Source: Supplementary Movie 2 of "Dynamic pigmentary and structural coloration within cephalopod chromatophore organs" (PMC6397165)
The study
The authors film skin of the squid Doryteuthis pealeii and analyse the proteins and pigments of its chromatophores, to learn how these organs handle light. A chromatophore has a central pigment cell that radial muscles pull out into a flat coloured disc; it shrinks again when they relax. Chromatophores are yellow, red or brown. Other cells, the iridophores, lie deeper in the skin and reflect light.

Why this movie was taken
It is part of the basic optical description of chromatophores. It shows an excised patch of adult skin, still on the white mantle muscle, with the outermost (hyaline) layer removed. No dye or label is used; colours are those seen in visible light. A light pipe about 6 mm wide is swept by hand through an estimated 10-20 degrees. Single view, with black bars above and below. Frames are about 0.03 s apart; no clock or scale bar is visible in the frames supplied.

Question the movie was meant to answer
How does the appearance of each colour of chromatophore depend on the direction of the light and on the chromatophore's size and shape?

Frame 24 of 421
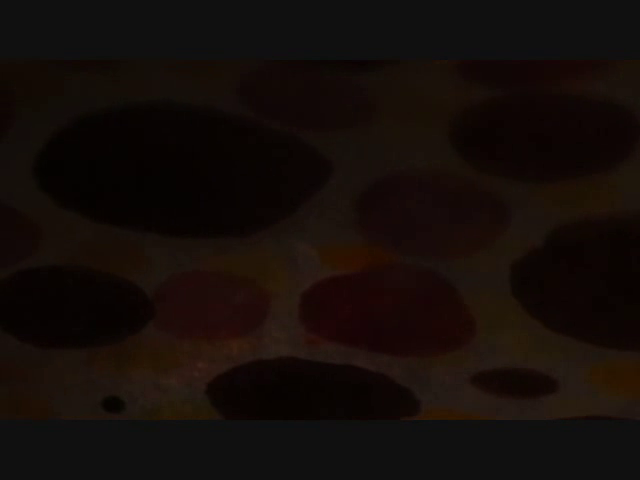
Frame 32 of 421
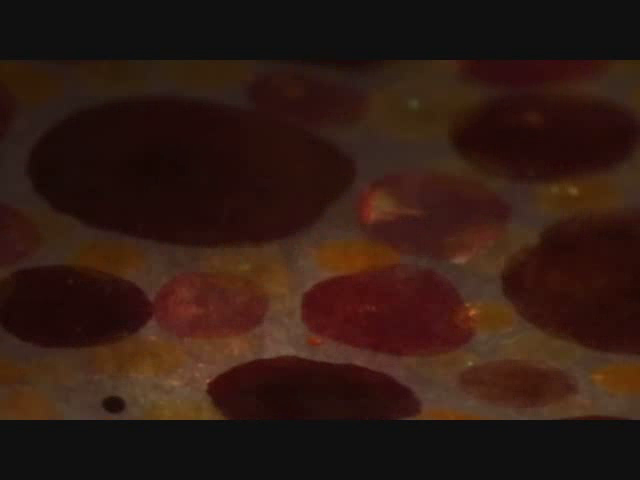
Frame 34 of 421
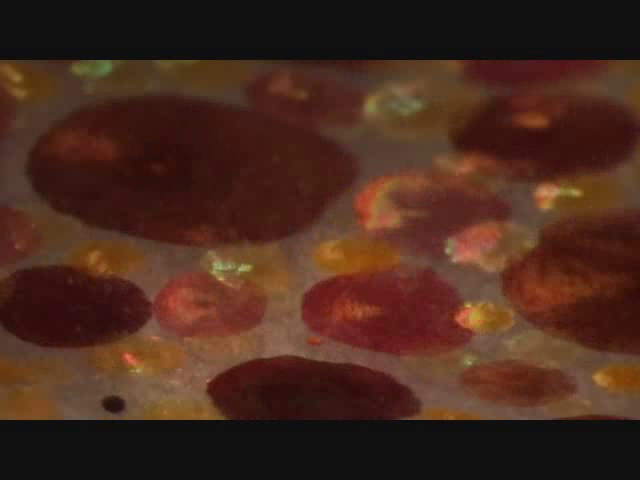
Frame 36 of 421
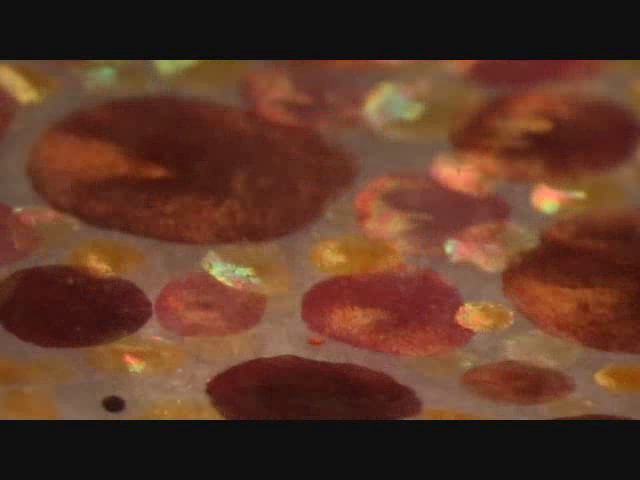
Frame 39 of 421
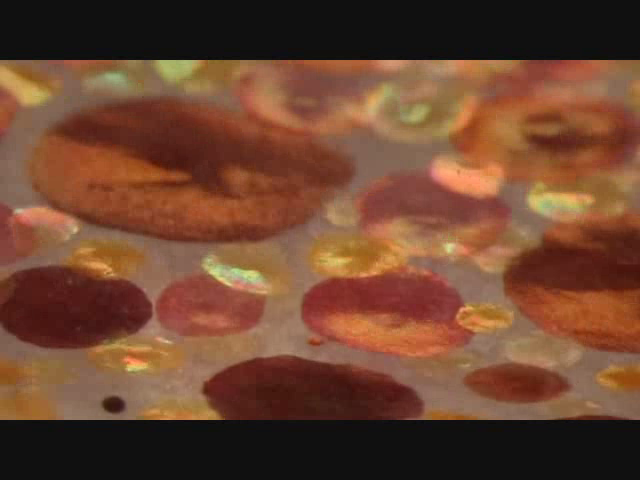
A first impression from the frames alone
Chromatophores of all three colours reflect light directionally, so they are not only pigment filters. Seen: within about 0.2 s sheen appears inside or along chromatophore outlines of every colour (green-gold on yellow, orange-pink on red, copper on brown), while most outlines barely change and the tissue between cells stays matte. Sheen dies and returns with later lamp swings (63-100, 412-421). Established: pigment absorption alone should change little with light direction, and structural colour in squid skin is classically assigned to the deeper iridophores. Inference: a layered reflector sits in or around each chromatophore organ, so one organ combines pigmentary and structural colour.

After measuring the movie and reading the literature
Squid colour spots also flash reflected light
When a lamp is swept over squid skin, most yellow, all counted red and the larger of the brown pigment organs light up with direction-dependent reflections; the effect is real and is the headline result of the source paper.

Squid chromatophores were long treated as pigment filters, with structural colour left to deeper iridophores. The first reader saw sheen appear inside yellow, red and brown chromatophores within about 0.2 s and inferred a reflector in or around each organ. The observation holds. The inference is well supported, but it is the paper's own central claim. Polarisation, spectra at known angles and removal of iridophores could not be tested here.

The whole field brightens in these frames, so I compared each cell with bare tissue. In frames 32-39, 8 of 10 yellow, 5 of 5 red and 3 of 7 brown cells gain more than the highest of four tissue patches. Two of the red cells pass narrowly, and that one tissue patch also rises in frames 32-33 before settling. The largest brown disc rises locally from 0.25 to 0.78 of tissue brightness, and the lower half of a red disc from 0.60 to 0.98 while its upper half stays near 0.65; both decline by frame 73 and are near baseline by frame 412. Sheen pixels lie inside pigment outlines 84% of the time, against 57% by chance.

Not every cell takes part. Two large brown discs stay mostly matte, with slight lightening and faint streaks on one. So 'all three colours' is right for classes, not for every cell.

Deep iridophores fit poorly. In the one contracting yellow cell tested, sheen shrinks with the cell and runs through pink-red, green, yellow, orange and red while tissue brightness barely changes. In Movie 5, described as having stationary light, yellow cells glint when stimulation opens them. Movies 1, 3 and 4 also show reflecting yellow cells, but brown cells in Movies 3 and 5 reflect little. Co-movement was not tested for red or brown cells.

The movie shows where light returns from, not what returns it. The paper supplies reflectin label in sheath cells, folded membranes and a multilayer estimate, and concedes that the exact component is unresolved. I infer a reflector attached to the organ at 0.8-0.9 depending on colour, and sheath-cell layers at about 0.65.

The paper states the finding in its abstract, Results and Discussion, cites this movie for all three colours and plots one of its cells in Fig. 3. A 2022 review repeats it. A small residue is that red and brown sheen is nearly always orange whereas yellow cells vary more; uncalibrated video cannot settle whether that is pigment tint. Confirmed, correct and already published: score low.

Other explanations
1. Deeper iridophores seen through pigment (about 0.07 for yellow, 0.15 for red and brown, where co-movement was not tested). For: iridophores lie below. Against: registration, shrinkage with a contracting cell, appearance on expansion under fixed light. Static iridophores look like broad greenish patches in Movie 1.
2. Surface glare (about 0.03 as main cause). For: lamp-dependent; matte brown discs also lighten by about 0.2, so a general veil contributes; tissue patch P3 gains 0.34 in frame 32. Against: P3 is back near baseline while cells flash; yellow cells show green and pink; light added to the two main copper browns is short of blue (B/R 0.55-0.59). No polariser test.
3. Lamp brightness or exposure alone. Rejected: tissue is similar in frames 39 and 73 (116.9 and 109.5) with very different sheen in the brown left part and lower red. The upper-right brown disc stays bright in frame 73 (gain 0.49), so cells do not switch off together.
4. For red and brown only: directional reflection tinted by pigment, without interference colour (about 0.5). For: 91-99% of sheen pixels there are orange in raw hue. This keeps the reflector but leaves structural hue unproven.

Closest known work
PMC6397165 (source; opened): same movie, observation and inference, plus reflectin and sheath cells. What is left as new: nothing of substance.
PMC9779258 (2022 reflectin review; matching passages opened): already repeats the result, 'reflectin-containing sheath cells enveloping the pigment sac can produce structural colors', citing the source paper.
Not opened, search openings only: PMC9259870 (reflectin localisation) and PMC4021644 (day geckos, pigment and structural elements co-localised in skin).

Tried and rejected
- Cut-off of 0.25 for counting: passed 1 of 4 tissue patches, so replaced by 'above the highest tissue patch'.
- Counts over frames 32-363 not used: patch P4 gains 0.58 and a closed brown dot 0.56; the dot and the bottom brown disc peak at about the same frames (325-333), which suggests tissue movement, not sheen (inference).
- A first 'matrix control' at upper left was contaminated by a reflecting yellow cell.
- Channel-normalised spread inside large discs does not follow the sheen (brown_big 0.55 in frame 1, 0.48 in frame 39): this measurement went against the reading. I think it over-weights the dim blue channel, and used luminance instead.
- Registration in frames 405-415 is not above chance: 61%, range 38-74%; sheen covers only 3% of the field then.
- Movie 3 glint area spans 1.5-14.9%, but the minimum is near a lamp dimming, so it supports direction only loosely.
- First script failed on a missing module.

